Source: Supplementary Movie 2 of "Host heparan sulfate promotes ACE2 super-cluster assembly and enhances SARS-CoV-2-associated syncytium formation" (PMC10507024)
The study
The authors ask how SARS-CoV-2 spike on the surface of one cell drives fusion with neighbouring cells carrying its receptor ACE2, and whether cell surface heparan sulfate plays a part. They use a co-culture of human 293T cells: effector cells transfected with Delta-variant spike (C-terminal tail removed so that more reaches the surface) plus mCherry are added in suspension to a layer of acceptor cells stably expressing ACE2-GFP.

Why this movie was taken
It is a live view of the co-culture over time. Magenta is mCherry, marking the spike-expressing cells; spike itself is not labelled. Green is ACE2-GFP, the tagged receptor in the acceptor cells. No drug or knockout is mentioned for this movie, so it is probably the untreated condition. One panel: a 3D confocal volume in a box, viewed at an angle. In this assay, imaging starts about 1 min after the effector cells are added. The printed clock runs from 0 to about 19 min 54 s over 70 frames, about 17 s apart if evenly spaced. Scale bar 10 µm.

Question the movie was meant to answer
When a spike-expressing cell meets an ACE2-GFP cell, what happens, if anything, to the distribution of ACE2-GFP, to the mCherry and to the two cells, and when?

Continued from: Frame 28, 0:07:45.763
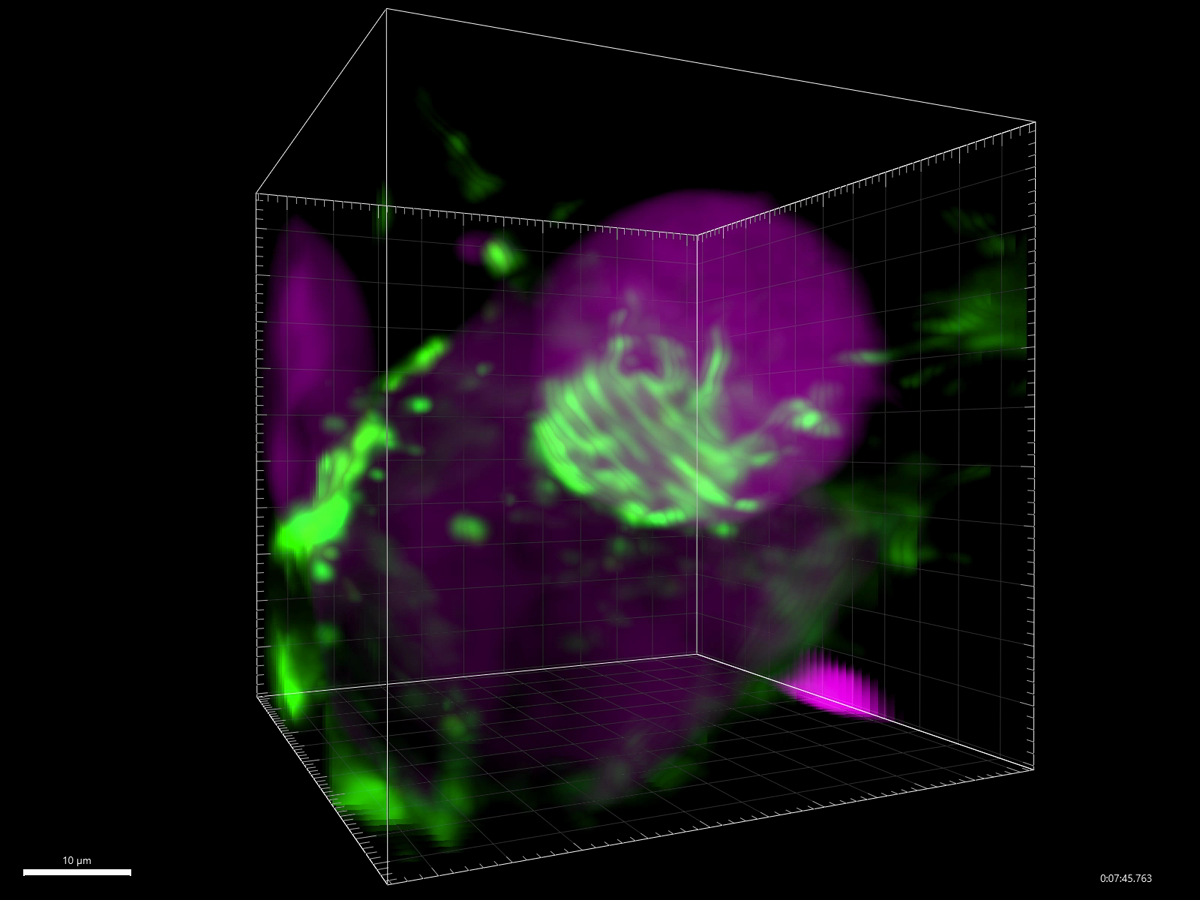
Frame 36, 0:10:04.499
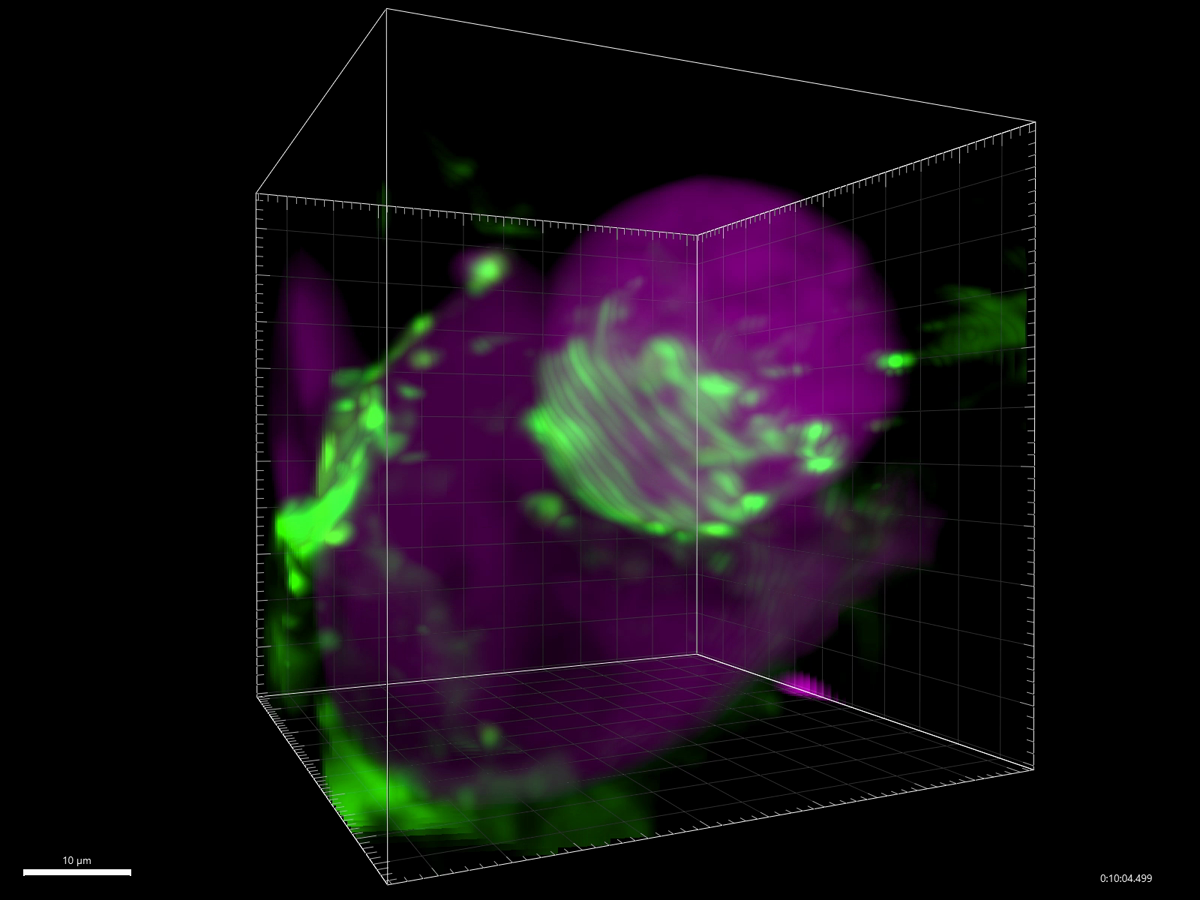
The acceptor has filled to a plateau with the third effector's cytoplasm, but the cell bodies have not merged. mCherry in the acceptor rises until about 8:20 and then levels off, now extending into a thin flap on its far flank, where ACE2-GFP has faded. The third effector keeps dimming, and its cytoplasm beside the contact comes to match the acceptor, so their shared pool is approaching balance. Two brighter lobes inside it lag behind, perhaps nuclear or thicker regions that release mCherry more slowly. It also narrows, so some of it may be shrinking or leaving view.

The round effector keeps its shape, stays much brighter than the acceptor and shows no dimming, so its own large ACE2-GFP contact still holds the cytoplasms apart, at least at this sensitivity. The main ACE2-GFP sheet persists. Its far edge breaks into bright lumps from about 8:38, perhaps where membranes are folding or fusing locally. A neighbour's thin ACE2-GFP process brightens at its tip against the effector by 10:04, possibly a new capture site.

The large ACE2-GFP body travels about 5 µm to the main contact by 8:38, then stays beside it, consistent with intracellular transport or cytoplasmic flow.

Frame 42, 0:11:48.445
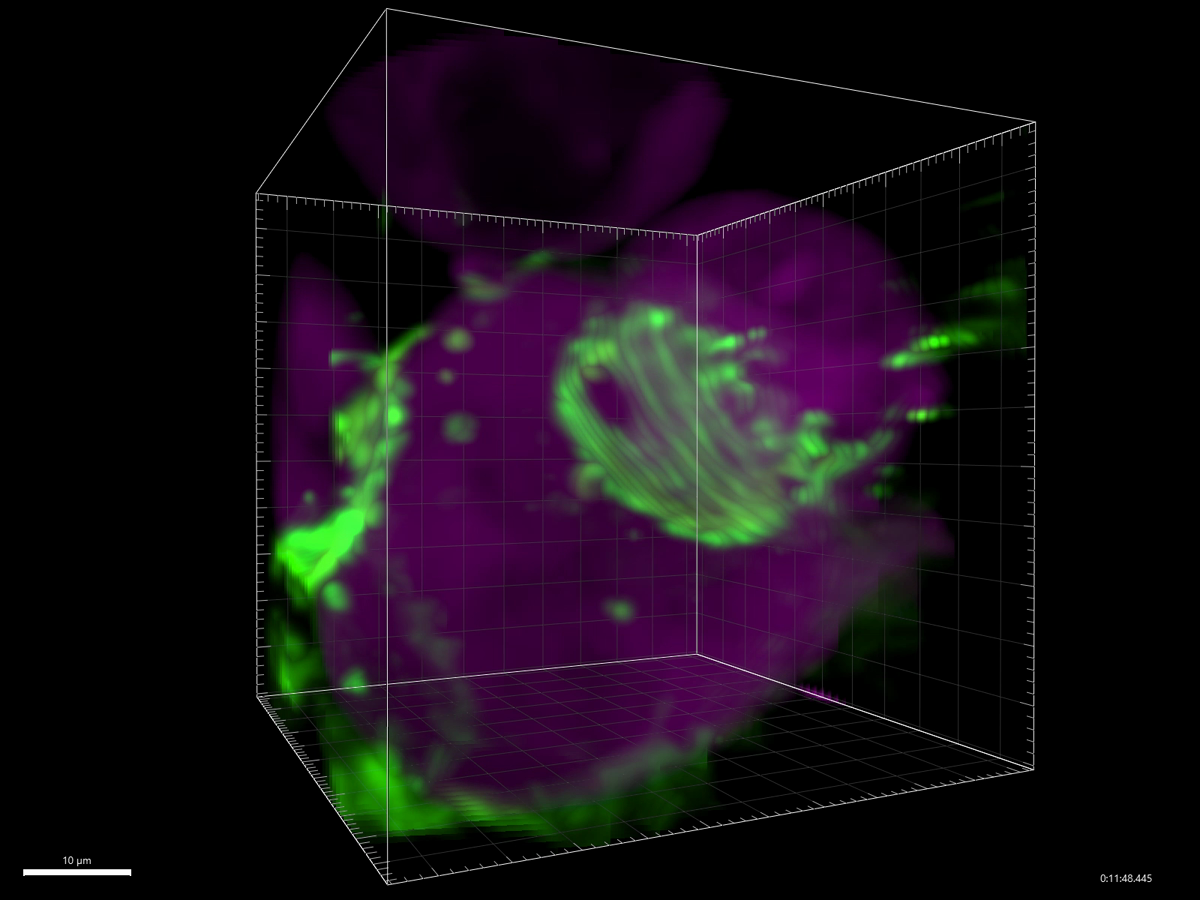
The round effector is now emptying its cytoplasm into the acceptor, probably because a fusion pore has opened or widened through the main contact. The effector holds its mCherry until about 10:56, dims slightly at 11:13, then falls sharply by 11:31 as the acceptor brightens; this reciprocal change is too fast for bleaching. The round cell is thus a second clear donor, joining about four minutes after the third effector and some ten minutes after its own ACE2 clusters formed. Clustering alone therefore does not set when a contact fuses.

The ACE2-GFP sheet thins locally at 11:31 and has a clear gap a few micrometres across at 11:48. This is probably the expanding pore, where the two membranes have merged and drawn back, although ACE2 could also have cleared from intact membrane. The rest of the sheet persists and both outlines remain.

A neighbour behind gains faint mCherry from 10:21–10:39, brightening with little change in shape around a dark centre. Because this starts before the round effector empties, the already filled acceptor is the simplest source, by an unresolved route. Another neighbour's processes touch the effector as bright, beaded ACE2-GFP strands, consistent with further capture. The brighter effector shrinks out of the volume by 11:48, so its fate is unknown.

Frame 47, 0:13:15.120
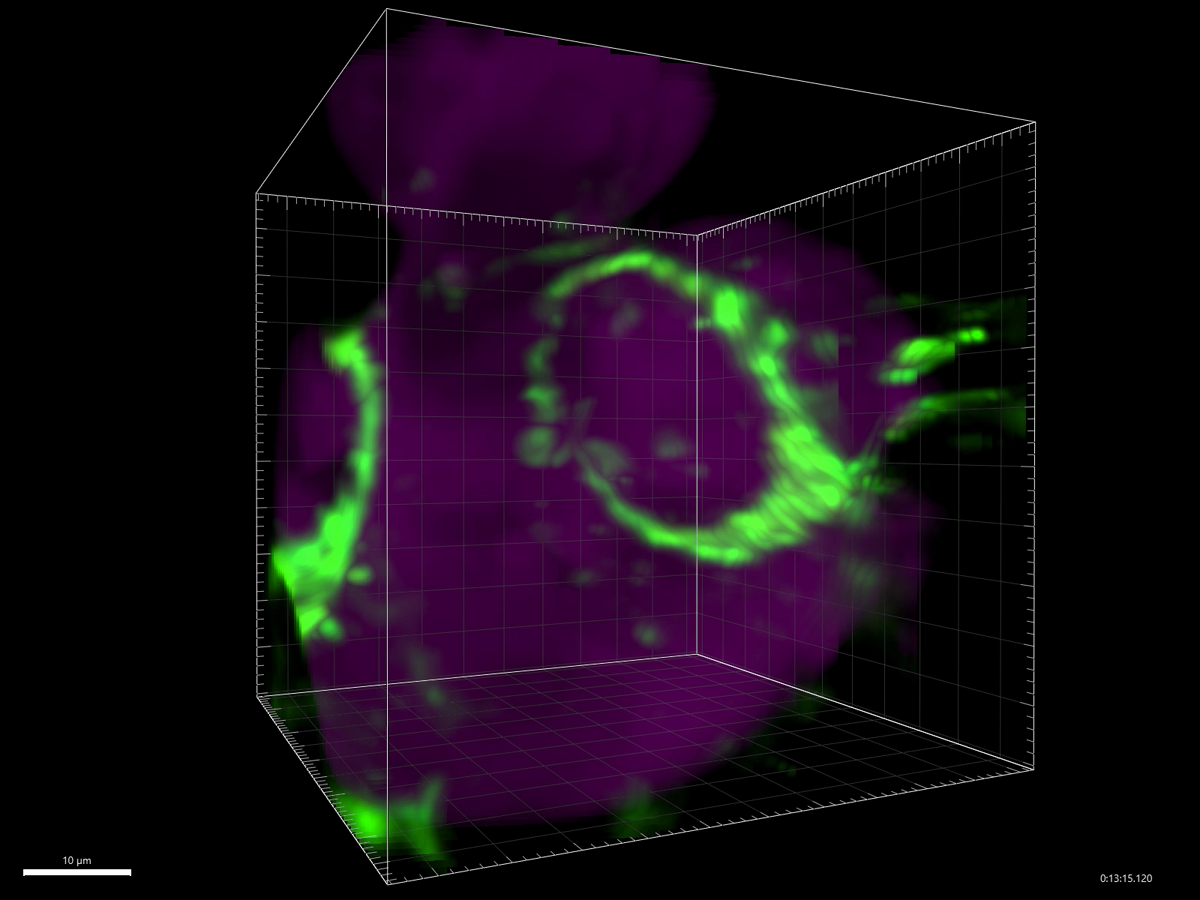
The fusion pore is now tearing open the main contact and turning acceptor and round effector into one syncytium. The few-micrometre gap widens steadily over about 90 s to roughly 20 µm, nearly the whole interface, and mCherry is almost level across it. This coherent expansion with content equalisation makes a true pore much likelier than ACE2 simply clearing from intact membrane.

ACE2-GFP is swept into a bright rim as the sheet shrinks, with the last broad sheet on the far lower side. Fused membrane probably retracts into the rim, carrying spike-bound ACE2; membrane tension and cortical actin could drive this. The near rim becomes beaded and breaks beside rounded ACE2-GFP bodies, perhaps where membrane is vesiculating.

The round effector's top lowers by about 2 µm, probably as the bodies begin to merge. The neighbour behind brightens, its dark centre fills, and the dark gap between it and the acceptor closes by 12:58, so mCherry looks continuous; this supports its inclusion, though projection could exaggerate that bridge. At the third effector, mCherry has come nearly level with the acceptor and ACE2-GFP condenses into a smoother arc, possibly the edge of another opening pore seen side-on, but no gap is resolved.

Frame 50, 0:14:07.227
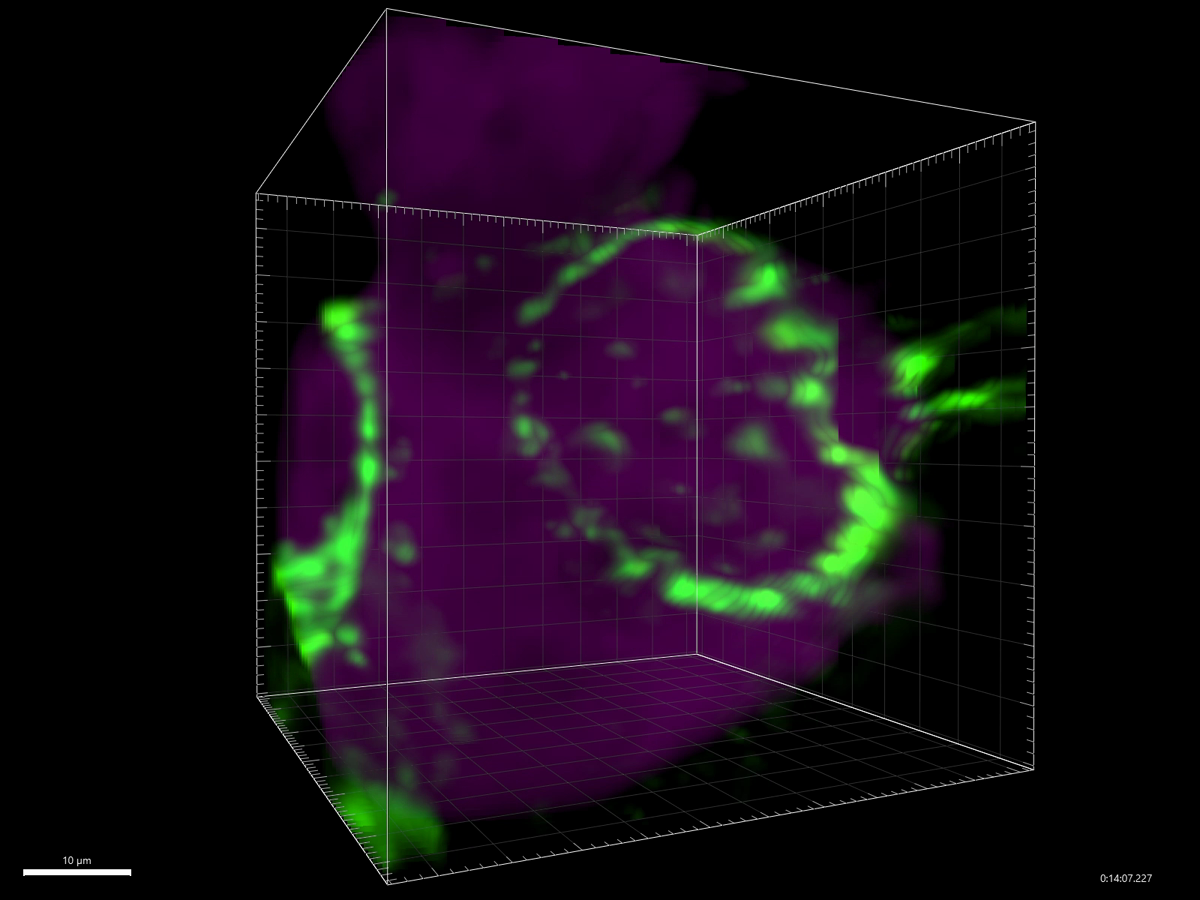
The syncytium's neck is still widening, and the round effector is losing its identity as a separate cell body. Over 52 s the ACE2-GFP ring grows from about 28 to 36 µm along its longer dimension, beyond the interface I had thought nearly consumed. Either membrane was still left to fuse, or the joined bodies are now spreading their shared edge; membrane and cortical tension could drive either. mCherry is even across the opening.

The last broad ACE2-GFP sheet narrows to a band, and the rim breaks into clumps: first along the upper far side, then the near side, whose thin continuous line becomes scattered puncta. More rounded ACE2-GFP bodies lie within the ring's outline. The fused double membrane is probably vesiculating into the shared cytoplasm, though pieces on the surface could project there too.

The neighbour's strand loses its link to the rim, while its processes thicken near the fused cell. The other effector's ACE2-GFP arc thins midway, without a resolved gap.

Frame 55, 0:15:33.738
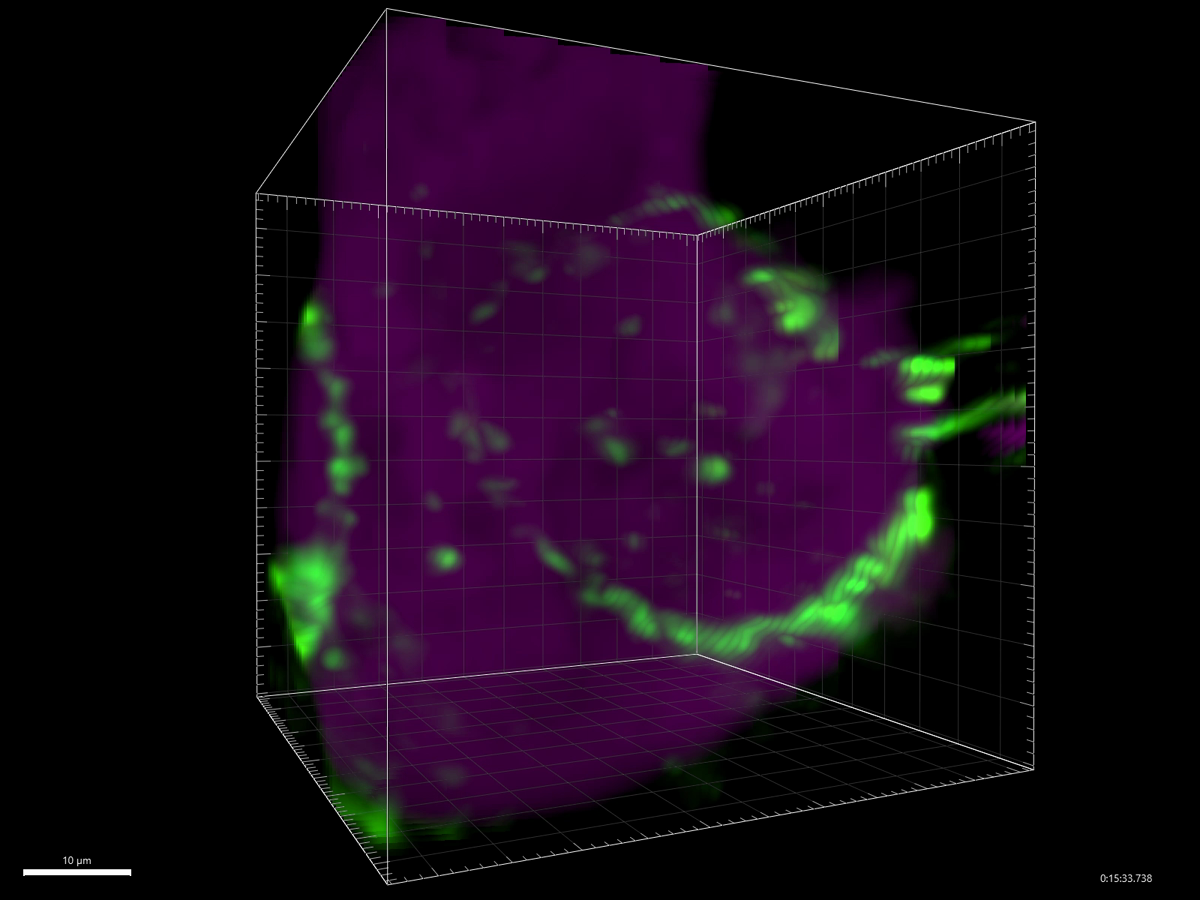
The syncytium is now consolidating: its neck keeps widening while the old contact is dismantled. The ACE2-GFP ring grows from about 36 to 43 µm along its longer dimension, more slowly than before, and mCherry stays even across it. Its side toward the acceptor body breaks into faint puncta that scatter into the shared cell, probably as fused double membrane vesiculates. The lower far arc persists as a thick band, perhaps unfused or folded membrane still holding spike–ACE2 complexes, while the upper far clumps gather into one patch.

The neighbour behind is joining more fully. The waist between it and the acceptor fills and straightens, strengthening the case for a real cytoplasmic bridge, though spreading could contribute.

At the third effector, the ACE2-GFP arc straightens, shifts outward and becomes a row of beads, as the first rim did. This contact was already passing mCherry, which is now similar on both sides, so its membranes are probably merging more widely too, though no opening is resolved.

The other neighbour's processes stay attached by bright ACE2-GFP tips, consistent with continuing capture by spike on the fused cell's surface.

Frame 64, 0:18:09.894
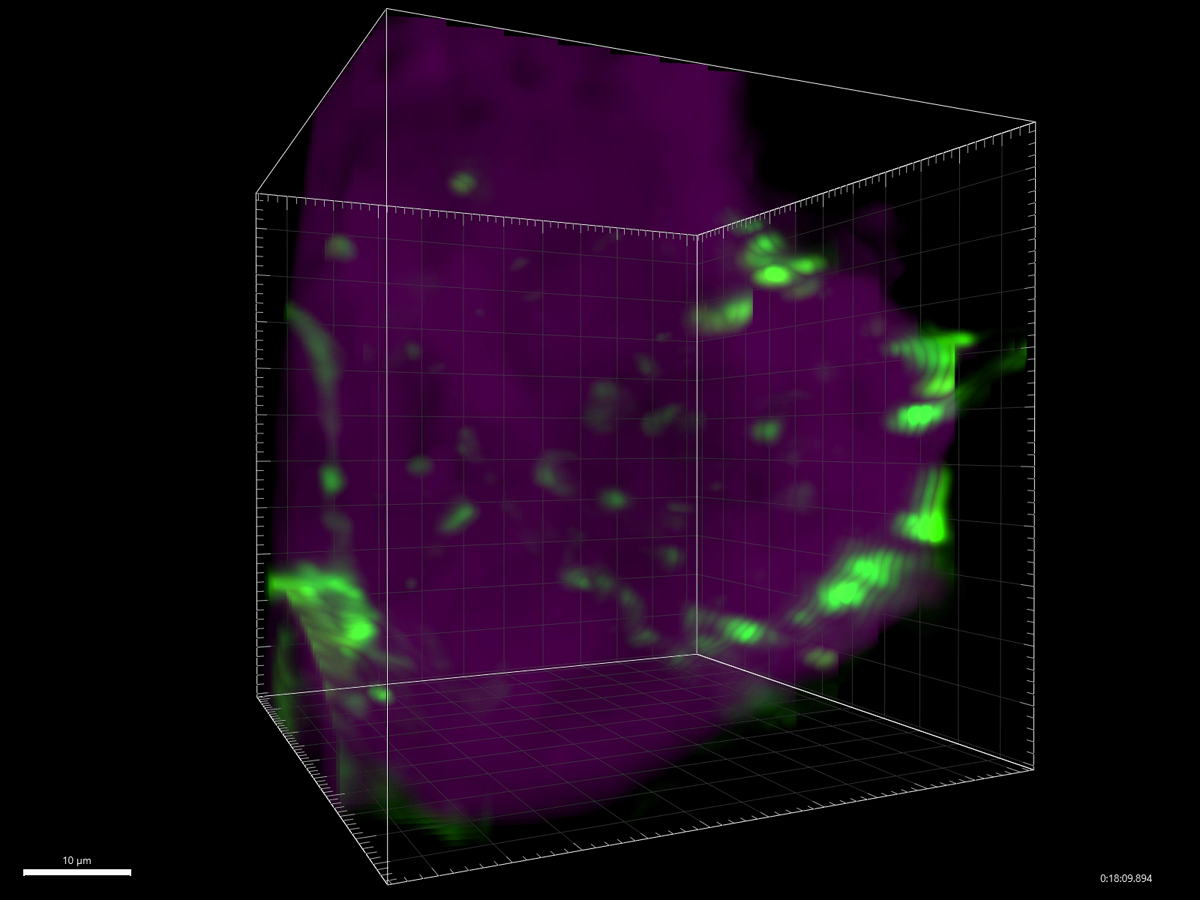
The syncytium is now disposing of what remains of the first contact rather than widening it. The lower far ACE2-GFP arc barely moves outward, so the neck has probably reached nearly the full width of the joined bodies. The arc becomes lumpy by about 16:08 and splits into separate bright patches by 17:52, while its near end fades to puncta. Residual spike–ACE2 membrane is probably condensing and vesiculating, as the rest of the rim did. The upper far patch also divides.

Rounded ACE2-GFP bodies keep shifting, and from about 17:17 one appears over the neighbour behind; this fits vesicles drifting through shared cytoplasm, though it could lie on the surface. mCherry stays even.

At the other effector, the beaded row thins to a faint strand as its bright lower end fans into a sheet, so that contact is being dismantled unevenly.

The other neighbour's process tips broaden into a bright patch against the fused cell by 17:52, and one process shortens, consistent with a new synapse-like contact forming; no mCherry transfer is visible there.

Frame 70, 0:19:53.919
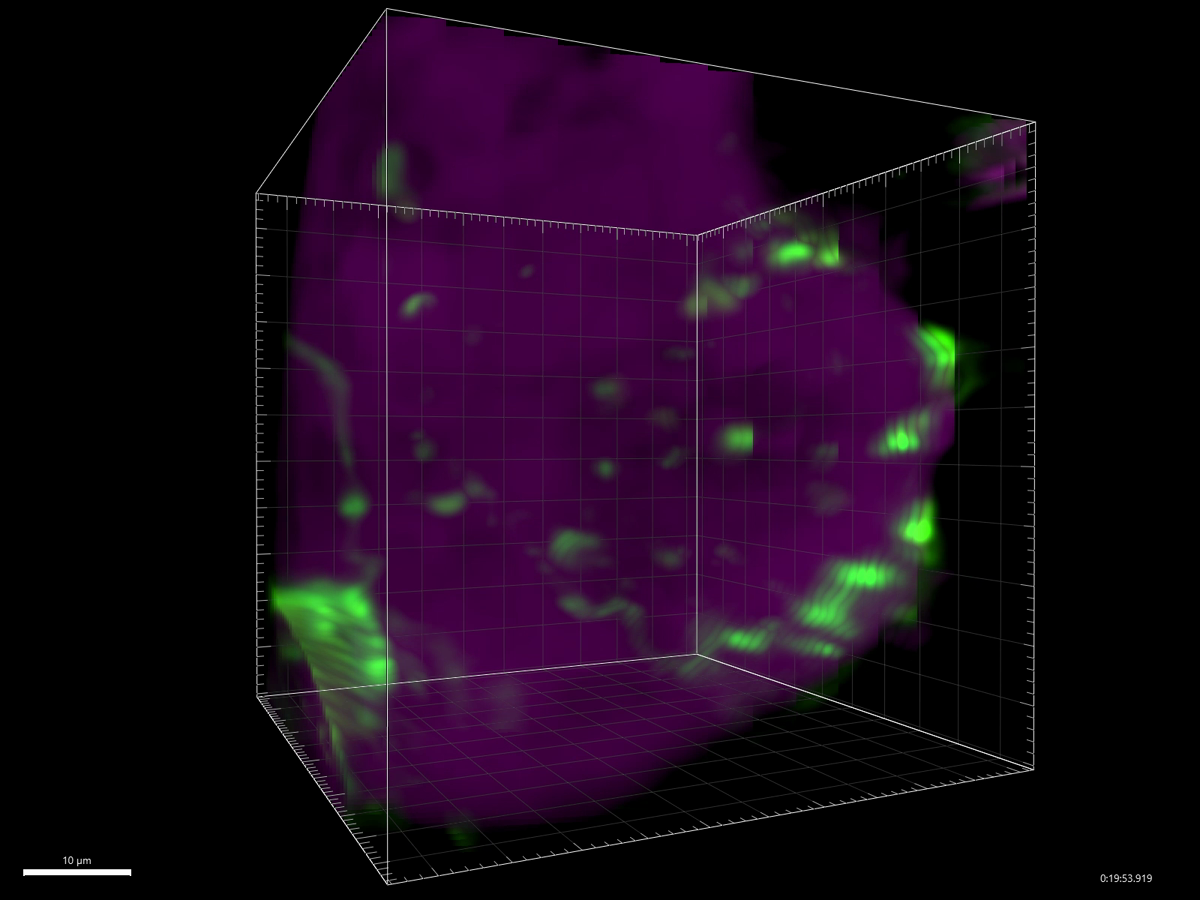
The syncytium has settled into a slow phase: its shape and even mCherry barely change, while leftover ACE2-GFP membrane keeps being reworked. Along the first contact, the remaining patches become more compact or fade, and the lower far arc divides further. Rounded ACE2-GFP bodies keep drifting inside the cell's outline, consistent with vesicle transport or cytoplasmic flow.

At the third effector, the bright ACE2-GFP sheet broadens to roughly 10 µm or more while the thin strand's bead slides 2–3 µm toward it. Fused membrane is probably retracting into a still unfused part of the contact, though the sheet may also be tilting into view.

The other neighbour's process shortens to a stub by 19:53, leaving a compact ACE2-GFP patch on the fused cell. It may have retracted or detached while spike held its receptor; no mCherry is visible in the process. Above it, at the far edge of the volume, a new mCherry-bright protrusion fringed with ACE2-GFP reaches in from 18:45; it may belong to another effector–acceptor contact or fused cell outside.

Overall, receptor clustering came first at both contacts, but the delay differed: mCherry left the third effector about four and a half minutes after clustering, and the round effector only about ten minutes after, when its contact visibly opened.

